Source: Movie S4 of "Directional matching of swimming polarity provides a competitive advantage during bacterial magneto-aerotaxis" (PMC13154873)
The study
The authors load cultures of the magnetotactic bacterium Magnetospirillum gryphiswaldense into flat glass capillaries sealed at one end, so that an oxygen gradient forms, and study how cells gather in a band (the aerotactic band) under controlled magnetic fields.

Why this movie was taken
It tests long light exposure. Cells are non-fluorescent wild type, precultured in zero magnetic field, and filmed in a homogeneous 400 µT field of southern polarity (SF setting). Single-panel dark-field view, 200x magnification: cells scatter light and appear bright on black; there is no fluorescent marker. Dark-field light stays on throughout; continuous blue light (GFP filter set) is added from 5 s to the end, labelled "blue light ON". Yellow triangles at the top probably mark the band's starting position. Total about 12 min, played 16 times faster. The stage was adjusted during recording, so shifts of the whole field may be stage movement. The meniscus side is not given in the text available; no scale bar is visible.

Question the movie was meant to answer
Does prolonged blue light affect the band's position or appearance, and how over time?

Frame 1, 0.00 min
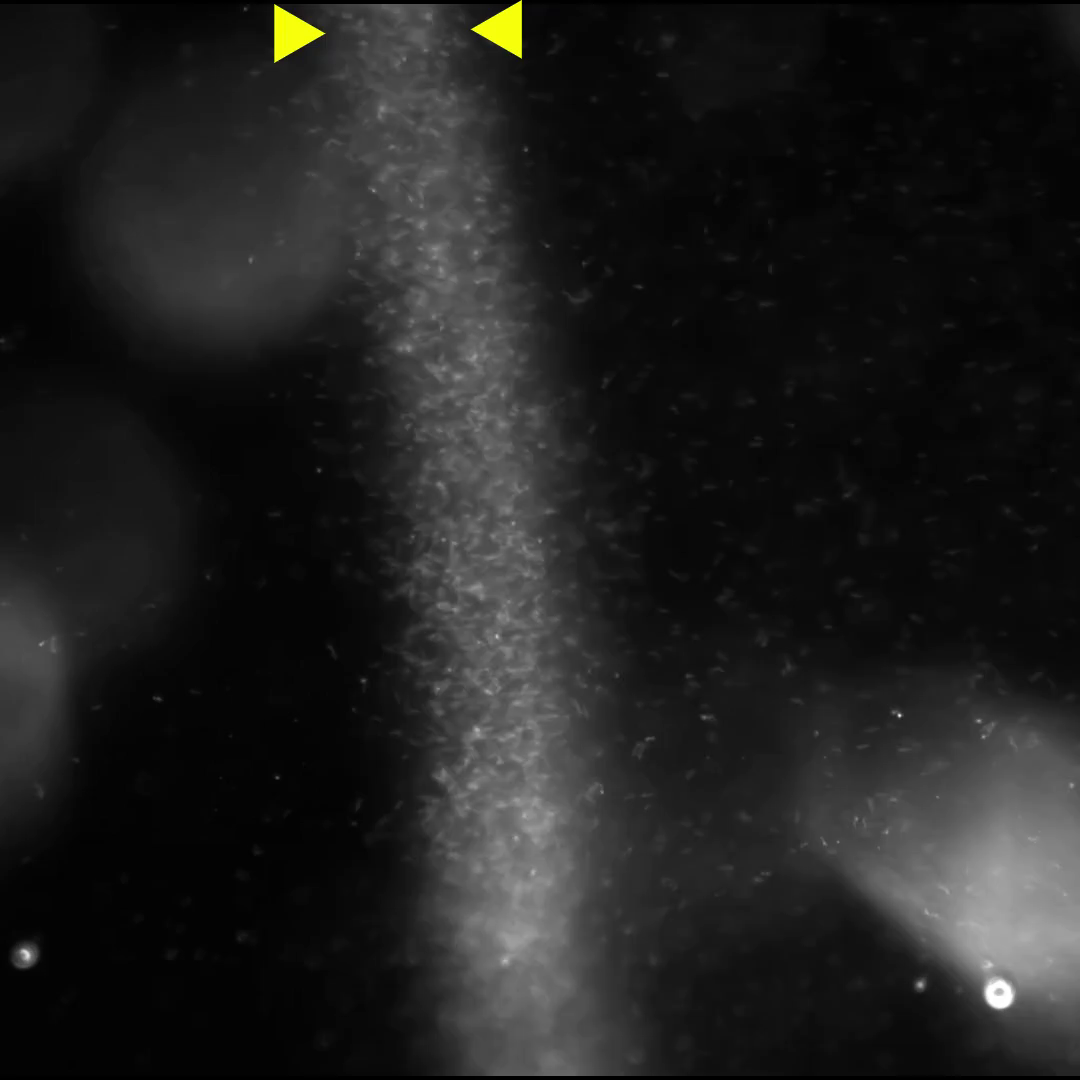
Magnetospirillum gryphiswaldense, a spiral, microaerophilic swimmer with a flagellum at each pole, is holding an aerotactic band here. In a sealed capillary, oxygen enters from the meniscus and the cells respire it, so they help make the gradient they navigate. Receptors sensing oxygen or the cell's energy state trigger swimming reversals when conditions worsen in either direction, which traps cells near their preferred low oxygen level. Each cell's magnetosome chain acts as a compass needle: the 400 µT field aligns the swimming axis, while aerotaxis decides when to reverse. Preculture in zero field should leave the population without a strong common polarity bias.

Before the blue light, the band is dense and continuous, with individual cells resolved as short bright streaks by scattering alone. Many streaks lie across the band, consistent with magnetic alignment along the gradient. Scattered cells are somewhat more numerous on the right flank than the left. In the study's short-exposure wild-type recording, where the meniscus side is given, the flank facing the meniscus is the nearly empty one, so the meniscus here is probably on the left, although this movie does not show it.

Blue light could disturb flavin-containing sensors, respiration or motility, or generate reactive oxygen. Altered oxygen preference or consumption should move the band; failing reversals or motility should blur or disperse it.

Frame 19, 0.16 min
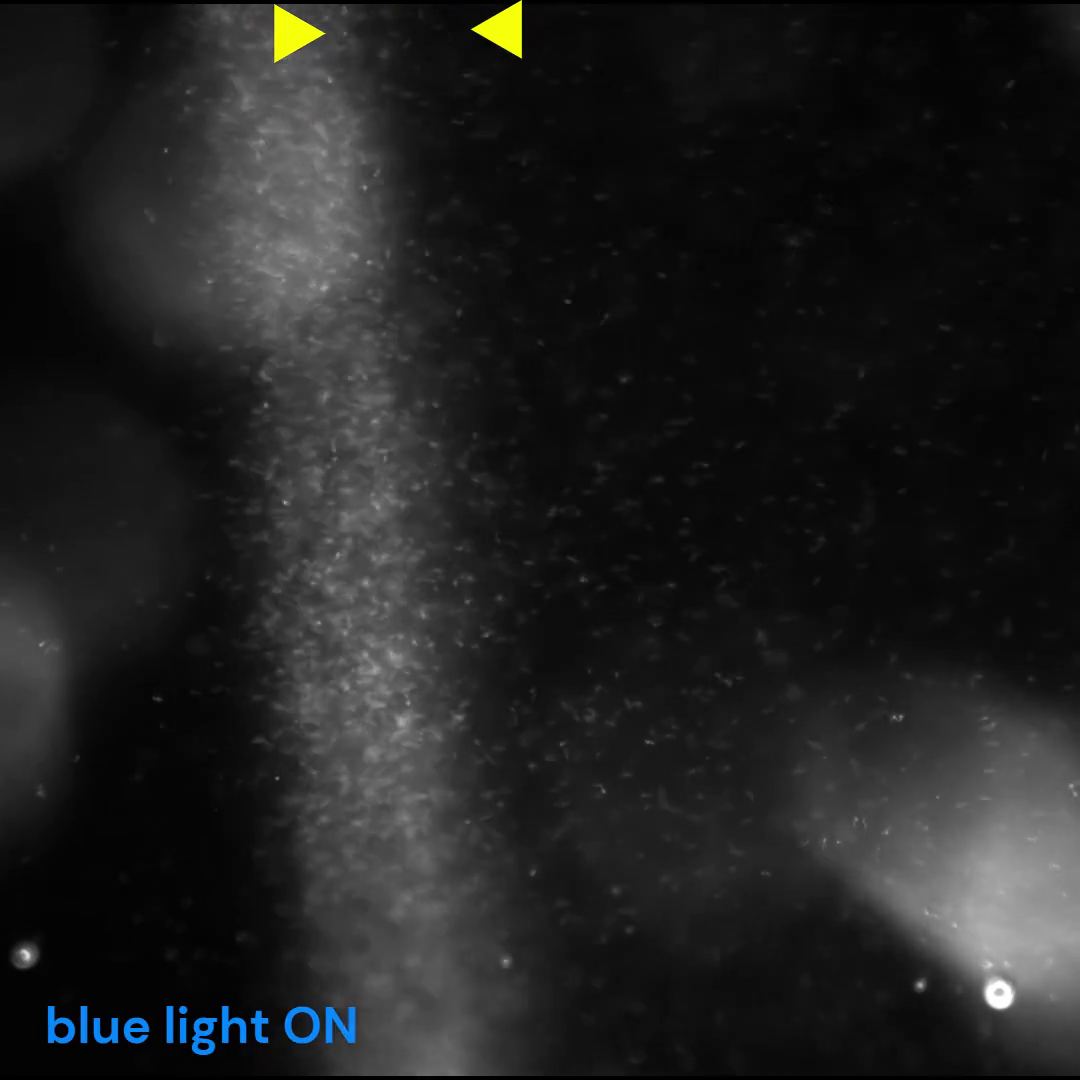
The band responds within seconds of blue light by moving toward the sparsely populated left flank. Before the light it drifts that way at only about one-fiftieth of its width per second; within about 3 s of light onset it travels roughly eight times faster, and by now it is displaced by about four-fifths of its starting width. Debris and the out-of-focus bodies stay put, so this is not stage movement. The slow drift can explain only a small part of it.

The cells also spread out slightly: the band stays dense but is now roughly 15-25% wider and a little dimmer at its crest. Most are evidently still swimming and reversing, so what changes is mainly where they reverse, which argues against rapid loss of motility.

Direction helps with mechanism. In the study's short-exposure movies, with the meniscus side stated, blue light drives bands toward the meniscus, and the sparse flank here is probably that side. Reduced respiration would let oxygen penetrate deeper and push the band the other way. More likely the cells now tolerate more oxygen, or consume it faster. In other work, loss of the flavin-bearing oxygen-repellent receptor CetBA2 places bands nearer the meniscus and makes them up to twice as wide (PMC12442639), so a flavin sensor is a plausible target, but this movie does not report it.

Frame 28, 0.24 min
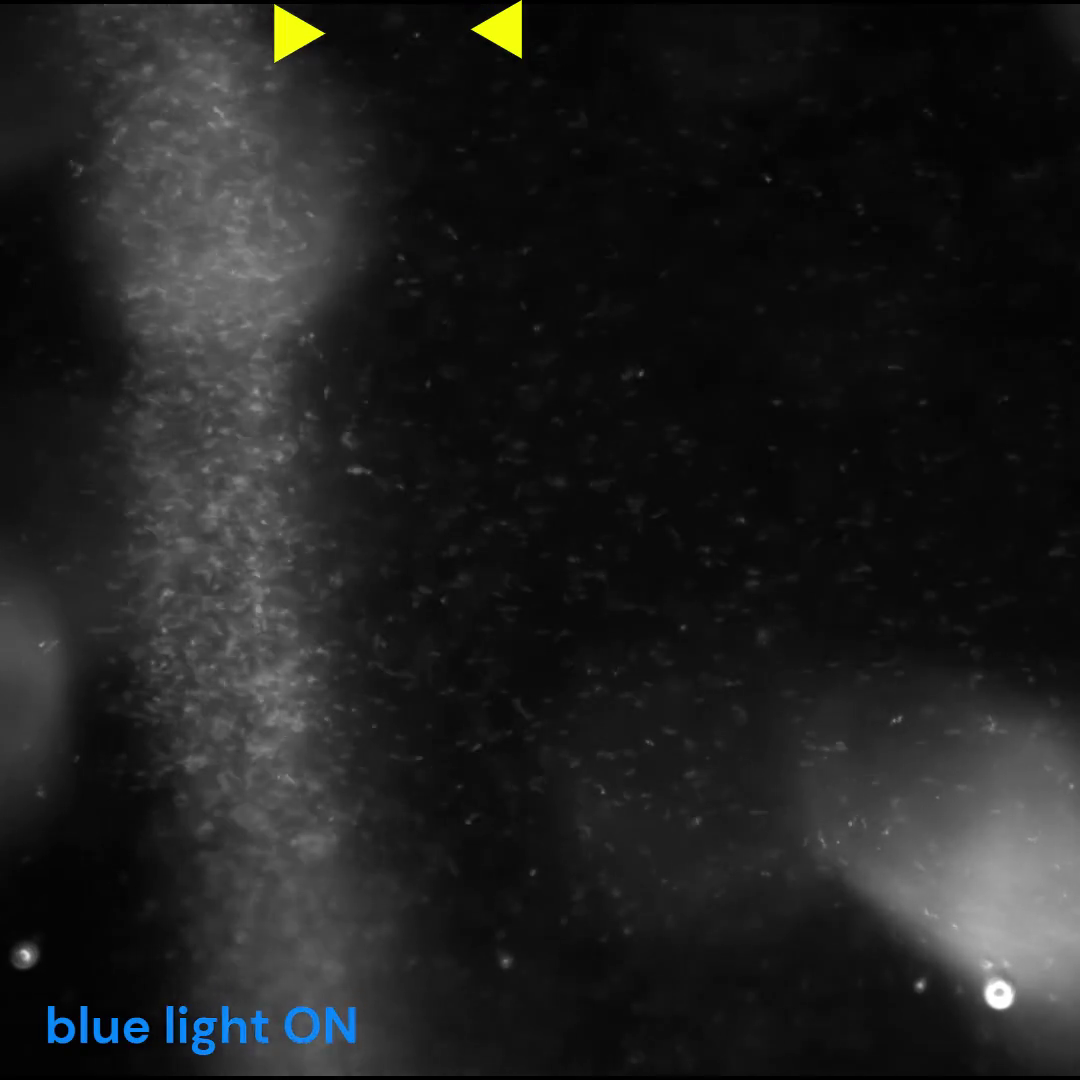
The band keeps migrating toward the sparsely populated left flank, covering about three-quarters of its starting width in under 5 s and leaving its starting position entirely. It remains dense and somewhat wider than before the light, and few cells are left in the zone it vacates, so the population is still swimming, reversing and re-centring together. The short streaks still lie mostly across the band, and scattered cells persist behind it, suggesting that magnetic alignment is intact.

The speed, about one starting width every six to seven seconds, has passed its peak but shows no sign of a halt, so the cells have not reached a new resting position. If the sparse flank faces the meniscus, as it does in the study's wild-type companion movie, the cells are moving into water that was richer in oxygen. They could be following a raised oxygen preference, or an oxygen contour drawn toward the meniscus by faster consumption. Only an oxygen measurement would separate these.

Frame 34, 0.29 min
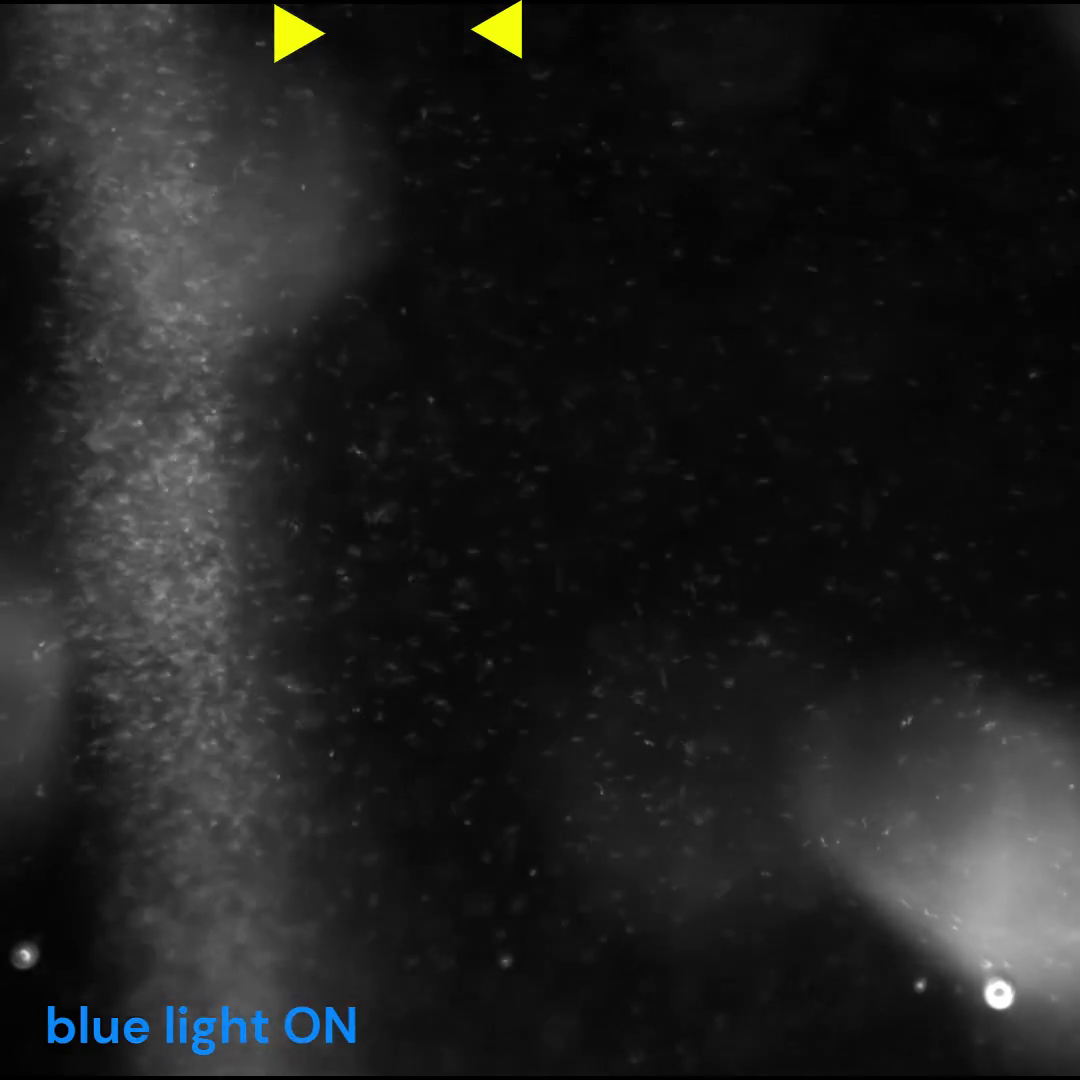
The band is still tracking a moving target: it has travelled roughly another two-fifths of its own width toward the sparsely populated left flank, with no halt or return. Its slant is largely preserved and its whole length advances together, so the cells probably share a cue that varies smoothly across the capillary, such as a displaced oxygen contour. Simple escape from the light would not by itself give a common direction, unless illumination is uneven. Polarity-biased swimming along the field could, but zero-field preculture makes a strong bias less likely, and in the study's companion movie a mutant without magnetosomes shifts under blue light too.

The cells remain densely packed, with many streaks lying across the band, so the reversals that confine them evidently still work. The band is about a quarter to a third wider than before the light, so confinement has loosened slightly. Scattered cells persist in the vacated region and beyond, so not every cell has moved into the band. The rounded haze on the band's upper right is a stationary out-of-focus body, not bacteria left behind. A raised oxygen preference or faster oxygen consumption both remain possible.

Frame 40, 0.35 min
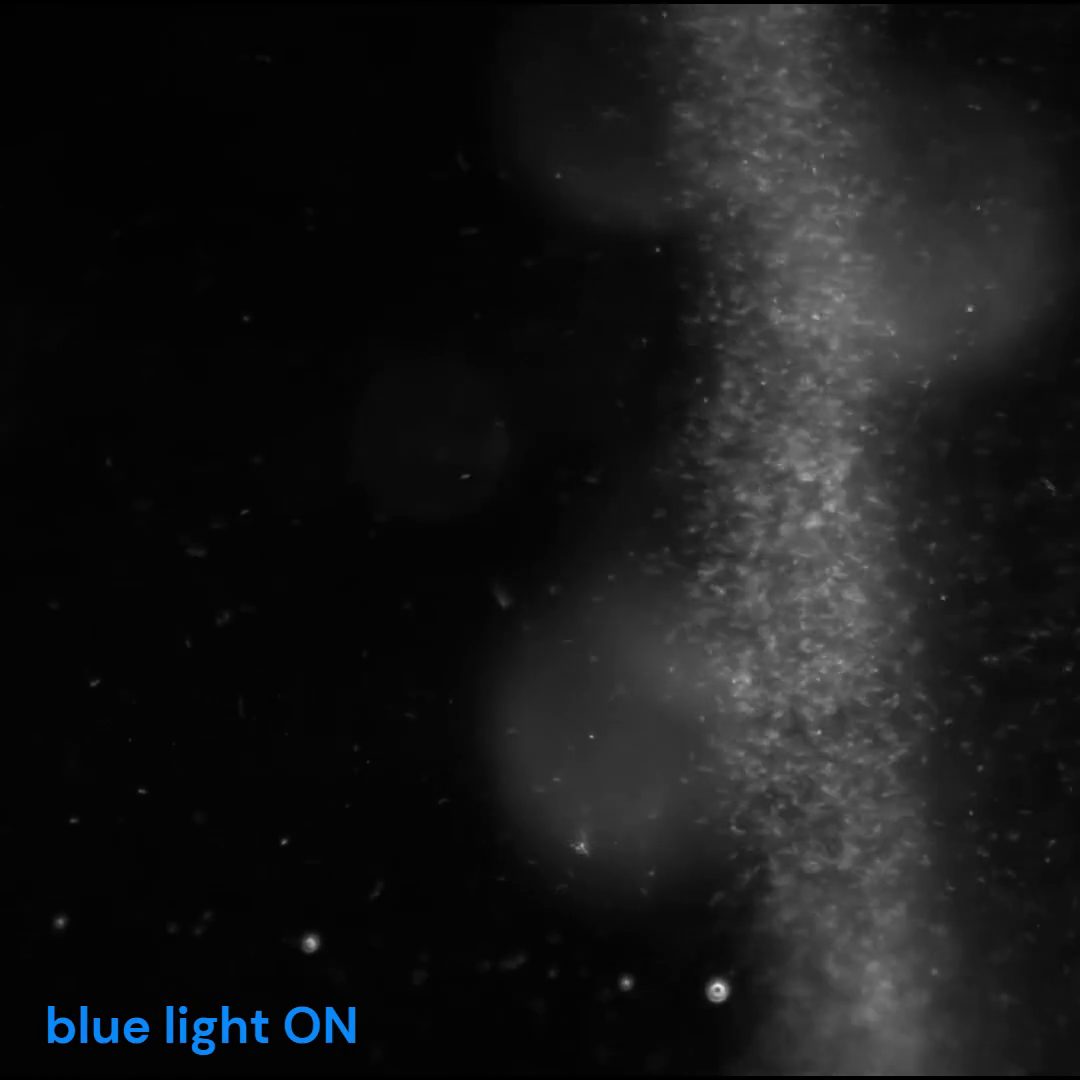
The band has not reversed: the large jump toward the right is stage repositioning, because the debris and out-of-focus bodies moved with it. Relative to those fixed landmarks, the population has advanced roughly another third of its own width toward the sparse left side, overlapping a hazy body it previously only bordered. The triangles have gone, so the landmarks are now the only positional reference.

The cells still form a dense, continuous band of similar width to the last interval, so motility and reversals evidently persist while the position at which they reverse keeps moving. The recentred field shows very few cells far ahead of the band and more behind it, so the migration is not being fed by a visible reserve of cells in front; the band itself is travelling. This distribution also matches the study's wild-type recording with a known meniscus, where the empty side faces the meniscus. The advance would then be up the original oxygen gradient, as expected from a raised oxygen preference or faster oxygen uptake, but not from reduced respiration.

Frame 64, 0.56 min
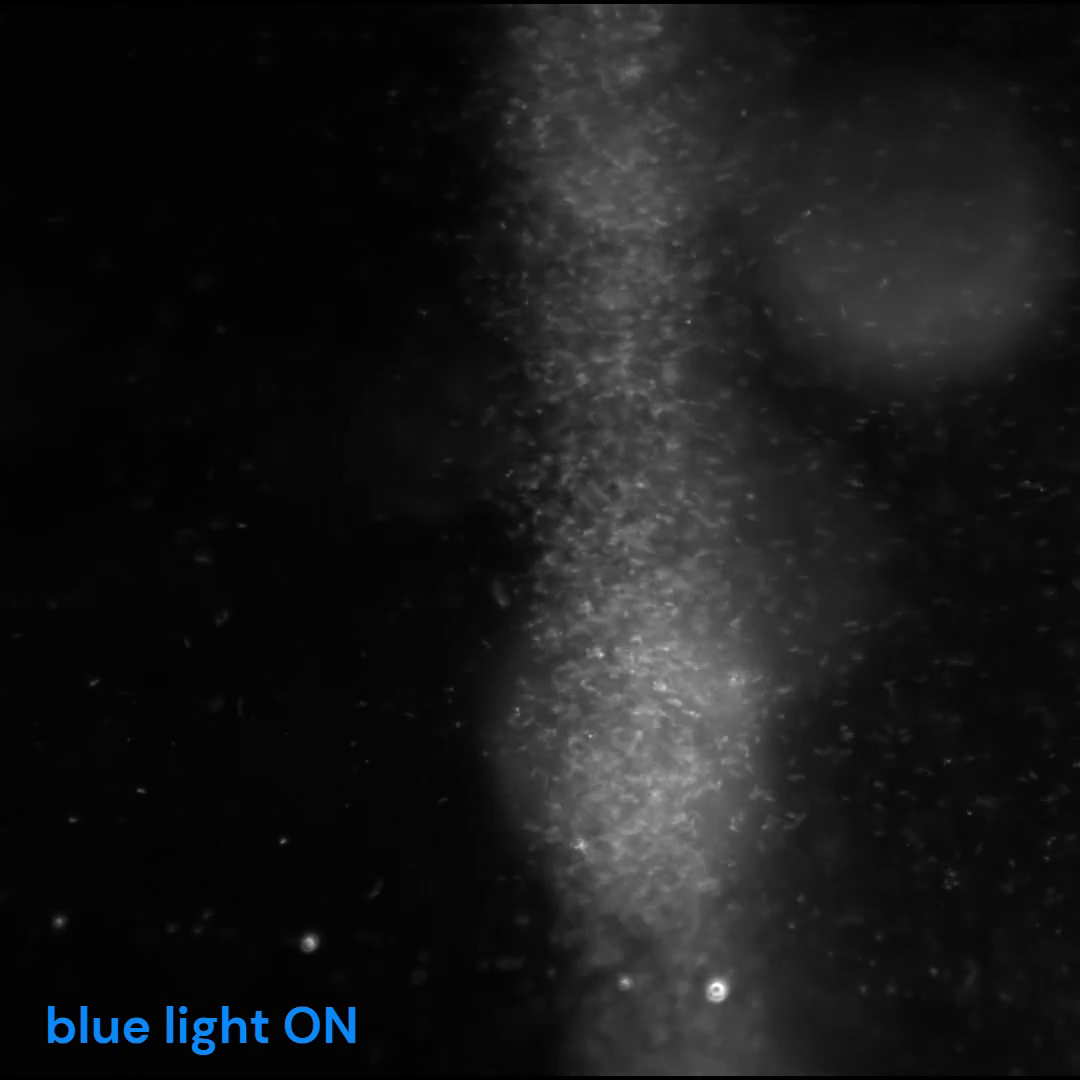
The band keeps moving toward the sparsely populated left side, advancing about nine-tenths of its width past debris that stays fixed, so this is migration and not stage movement. It remains dense and slanted, with scattered cells trailing behind and few ahead, so swimming and reversals still confine most cells. The advance is steady but runs at little more than half the peak speed just after light onset, hinting that the system is moving toward a new balance.

This took about 13 s. In other work these bacteria swim at 16-22 µm/s near the band (PMC4077765), so a population whose oxygen preference had simply stepped up might have been expected to arrive quickly. The slowing, sustained advance suggests that the oxygen profile is reorganising as the cells move, because they carry their own oxygen sink with them. A preference that keeps rising could look similar.

The bright bulge in the lower band overlies a stationary out-of-focus body, so it need not mean local accumulation.

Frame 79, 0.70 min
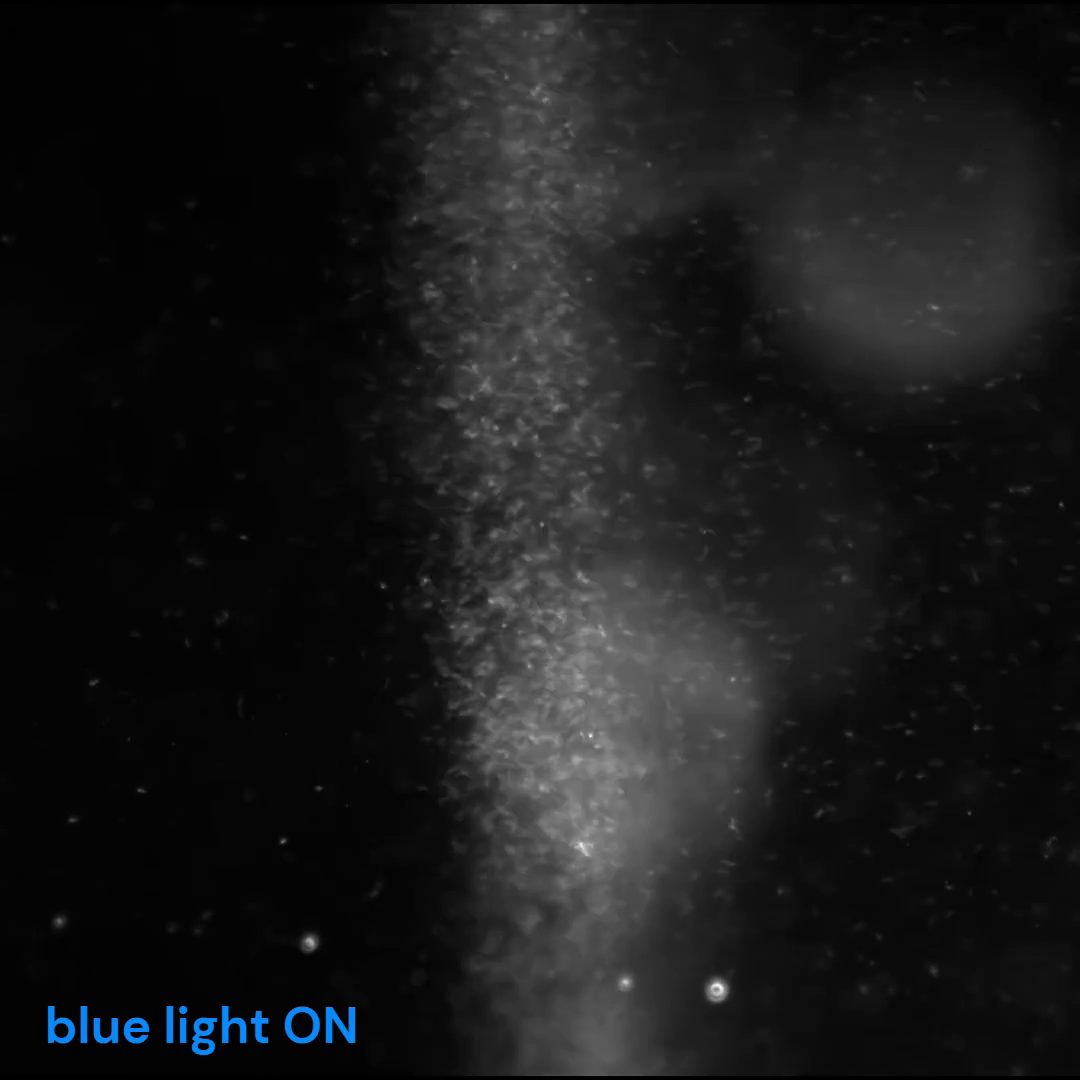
The band is still migrating toward the sparse left flank at nearly the same speed as in the previous interval: it gains about half its width in 8 s, only slightly slower on average. Top, middle and bottom advance by almost equal amounts past fixed debris, although the slant is by now less than half of what it was at the start, so the cells still share a smoothly moving cue. No resting position has been reached. An oxygen contour being drawn along with the respiring band, or a preference for more oxygen that the cells have not yet satisfied, would both produce this continued travel.

Cells remain confined, so reversals still work, although the leading edge now looks slightly looser. That could mean a shallower oxygen gradient or less precise reversals, but a small focus change could also explain it. Behind the band, most scattered cells lie along the presumed field axis, so magnetic alignment persists.

The band has largely uncovered the hazy body in its lower part, which stays put, confirming that the bulge was not local accumulation. Several bright specks ahead also never move, so even fewer swimmers occupy that flank than first appeared.

